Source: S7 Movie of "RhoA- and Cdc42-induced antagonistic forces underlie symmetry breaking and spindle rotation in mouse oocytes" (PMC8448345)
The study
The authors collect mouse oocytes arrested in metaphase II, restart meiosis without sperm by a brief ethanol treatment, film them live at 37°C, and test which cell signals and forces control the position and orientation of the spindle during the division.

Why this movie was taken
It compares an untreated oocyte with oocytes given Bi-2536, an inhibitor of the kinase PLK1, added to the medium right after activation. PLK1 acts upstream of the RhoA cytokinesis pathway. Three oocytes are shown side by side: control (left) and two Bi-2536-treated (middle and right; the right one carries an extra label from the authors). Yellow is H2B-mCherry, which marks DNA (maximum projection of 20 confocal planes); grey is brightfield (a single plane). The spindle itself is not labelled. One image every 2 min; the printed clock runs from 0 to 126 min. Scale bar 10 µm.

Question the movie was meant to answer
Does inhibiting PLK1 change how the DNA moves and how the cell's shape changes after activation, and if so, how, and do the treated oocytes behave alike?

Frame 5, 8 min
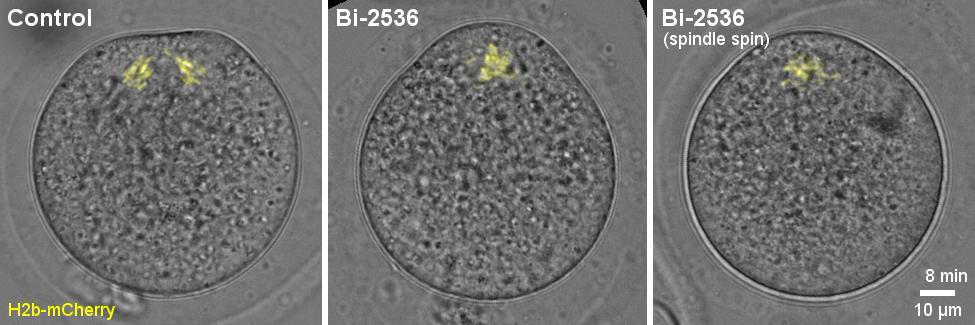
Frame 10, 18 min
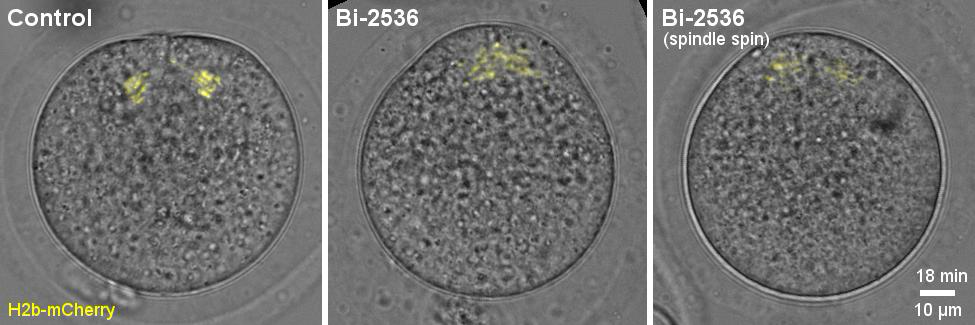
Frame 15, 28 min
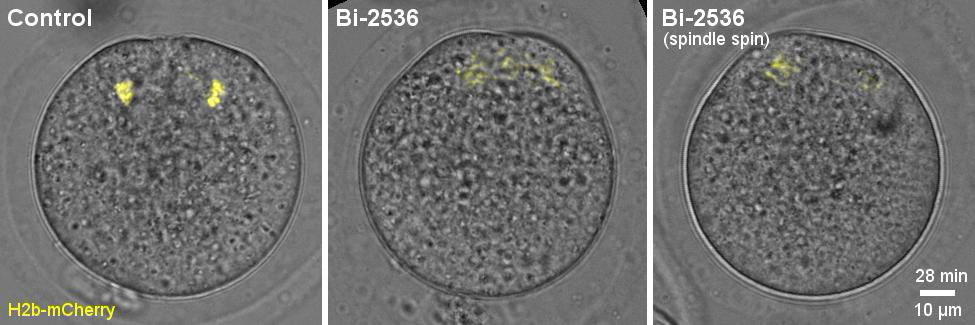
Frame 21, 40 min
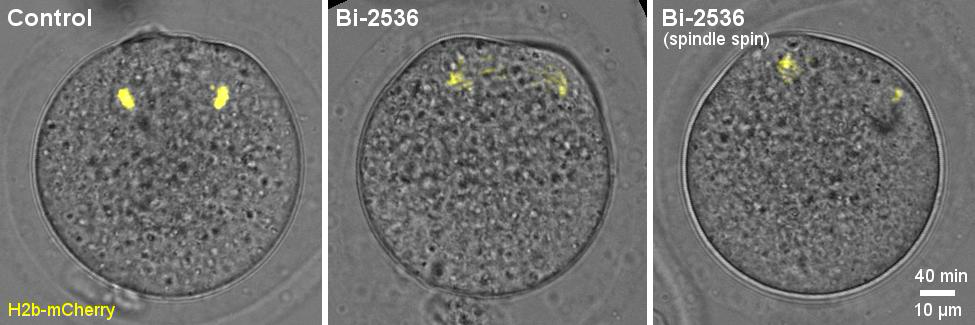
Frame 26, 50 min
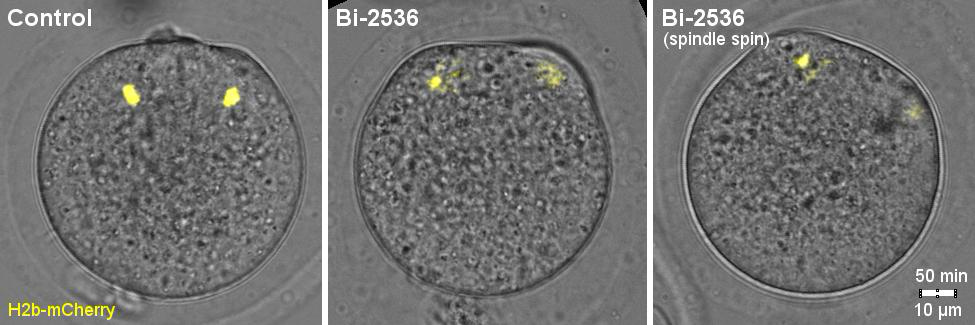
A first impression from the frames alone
The two chromatid plates reverse their mutual tilt, as if the flat spindle changes from bowed outward to bowed inward before it turns. Seen: from about 6 to 18 min the two plates lean together at their cortical ends (a roof shape, following the curve of the cortex). Between about 20 and 32 min this flips, and from then to 60 min their cortical ends are farther apart than their deep ends (a V). The flip overlaps the sinking of the sets, the inward streaming between them and the fading of the first fold. The notes mention a mirror tilt but not its reversal. Inference: if each plate stays roughly perpendicular to its local spindle axis, the midzone has been pushed or bent inward while both poles point back toward the cortex. A bent spindle could store elastic energy and be mechanically primed to tip either way, so turning might be a symmetric buckling followed by release. Alternatives: plate tilt may only reflect uneven pull by polar microtubules, chromatin compaction replacing loose trailing arms, or projection of a ring-shaped plate.

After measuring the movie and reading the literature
Chromatid sets change tilt as trailing arms compact
In a dividing mouse egg the two separating chromosome sets first look tilted together like a roof and later apart like a V, but much of the early tilt is probably trailing chromosome arms, and the change does not reveal which way the spindle is bent.

The tilt change is seen in 5 of 8 measured eggs, and 4 of 5 untreated ones; three of those repeats are weak or one-sided. Tests that cannot be run here are 3D plate tilt and kinetochore position, so the cause is untested.

In the control egg of this movie the two sets lean together by about 75 degrees at 2-8 min, pass zero near 20 min, and lean apart by about 35 degrees at 30 min and 78 at 60 min. The same object is not tilted at both ends. Early sets are loose streaks, probably chromatid arms, trailing inward and cortexward. Later they compact into bars whose long axis is the plate. The poleward edge, less affected by arms, turns less, from about -25 to +30 degrees, so compaction is not the whole story.

The tilt does not show the proposed inward bend. A plate perpendicular to its local axis forms a V when the midzone bows toward the cortex, and a roof when it bows inward; the reader had this reversed. In the single egg with labelled microtubules (S2), plates cross from roof to V at about 10-12 min while the spindle still bows cortexward. It is straight at 22-24 min and bows inward by 2% at 28 min, with rotation already begun. The bow reversal itself agrees with the reader's guess, but not with the evidence offered.

One egg with ROCK and Cdc42 inhibited goes from about -80 to +40 to +60 degrees by 30-46 min. The paper's averaged maps show no streaming in that condition, and I measure none inward before the switch, against 0.17 um/min in the control. However, weak inward motion of 0.09 um/min accompanies the V, and its right set is nearly round at the switch. This refutes strong flow as a requirement only provisionally.

Against any general rule, the late-rotating egg of S6 turned without a V, S1 changed by only about 20 degrees and reverted, and in S2 mainly one plate turned later.

The paper reduces clusters to centroids and measures no tilt in the figures opened. Its model already has a bendable elastic spindle pushed inward and tipping either way. Furrow-assisted rotation was described earlier, and myosin-dependent spindle bending is known in worms. What is left is a descriptive tilt change of unknown cause, of low interest until filmed in 3D.

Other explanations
1. Reader: the flip reports a spindle bent inward, storing energy before turning (about 7%). For: S2 spindle reverses its bow; weak inward flow during V in the double-inhibited egg. Against: inverted geometric sign; flip about 10 min before the bow change in S2; inward bow not before rotation; one untreated egg (S6 late) turned without a V. 2. V means plates perpendicular to an axis bowed cortexward (about 10%). For: in the main egg early streak directions and late plate normals both converge cortexward, and S2 has V with outward bow at 12-20 min. Against: S2 V with inward bow at 28-46 min. 3. Unequal microtubule or cortical pull on the plates (about 15%). For: poleward edge turns; Y-27632 egg shows V from about 32 min with outward flow, though its sets are nearly round. Against: V also with Cdc42 blocked; no direct test. 4. Projection or measurement only (about 3%): thresholds agree after 26 min and it recurs in other eggs, but angles may be projection-dependent.

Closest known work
Nearest: PMC8448345, the source (opened): elastic slightly bent spindle, midzone pushed inward, tipping to either side; no plate tilt and no curvature against time. PMC3179692 (opened, passages): mouse eggs, unilateral midzone furrow and cap protrusion rotate the anaphase II spindle; no plate tilt in the passages read. PMC10775986 (opened, passages): C. elegans meiotic spindles bend in a myosin-dependent manner after midzone crosslinker depletion; mutant state, other species. PMC11346515 (not opened): chromosome geometry in human mitosis. Left as new: only the descriptive roof-to-V change and, from one egg, its timing before the spindle's bow reversal.

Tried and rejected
Against my reading: S6 late egg stays -37 to about 0 through 48 min, then both plates turn the same way. S6 early egg: right set elongation 1.02-1.21 from 16 min, so only the left set's turn (46 to 116 deg) is solid. S1 changes only -12 to +9 and is back to about -2 to -7 at 20-30 min. In S2 the later V is mainly the left set (right stays 91-95 deg at 10-28 min). Double-inhibited egg: right set nearly round (1.05-1.3) around the switch, highest threshold erratic, V lost after 50 min. Y-27632 egg nearly round, not counted. Middle Bi-2536 egg: dispersed chromatin stays roofed (-108 to -49) at 28-100 min, not counted as a flip. Bow method: sign and zero correct on synthetic spindles, size underestimated (3.1% and 1.3% for 5%); S2 at 2-4 min is window dependent. Flow check: finds inward flow in the control and none in the Bi-2536 egg; an added 1 px shift was recovered only roughly (0.03-0.08 um/min for 0.07, one window -0.02), so it is coarse. The high-threshold S11 edge test failed.

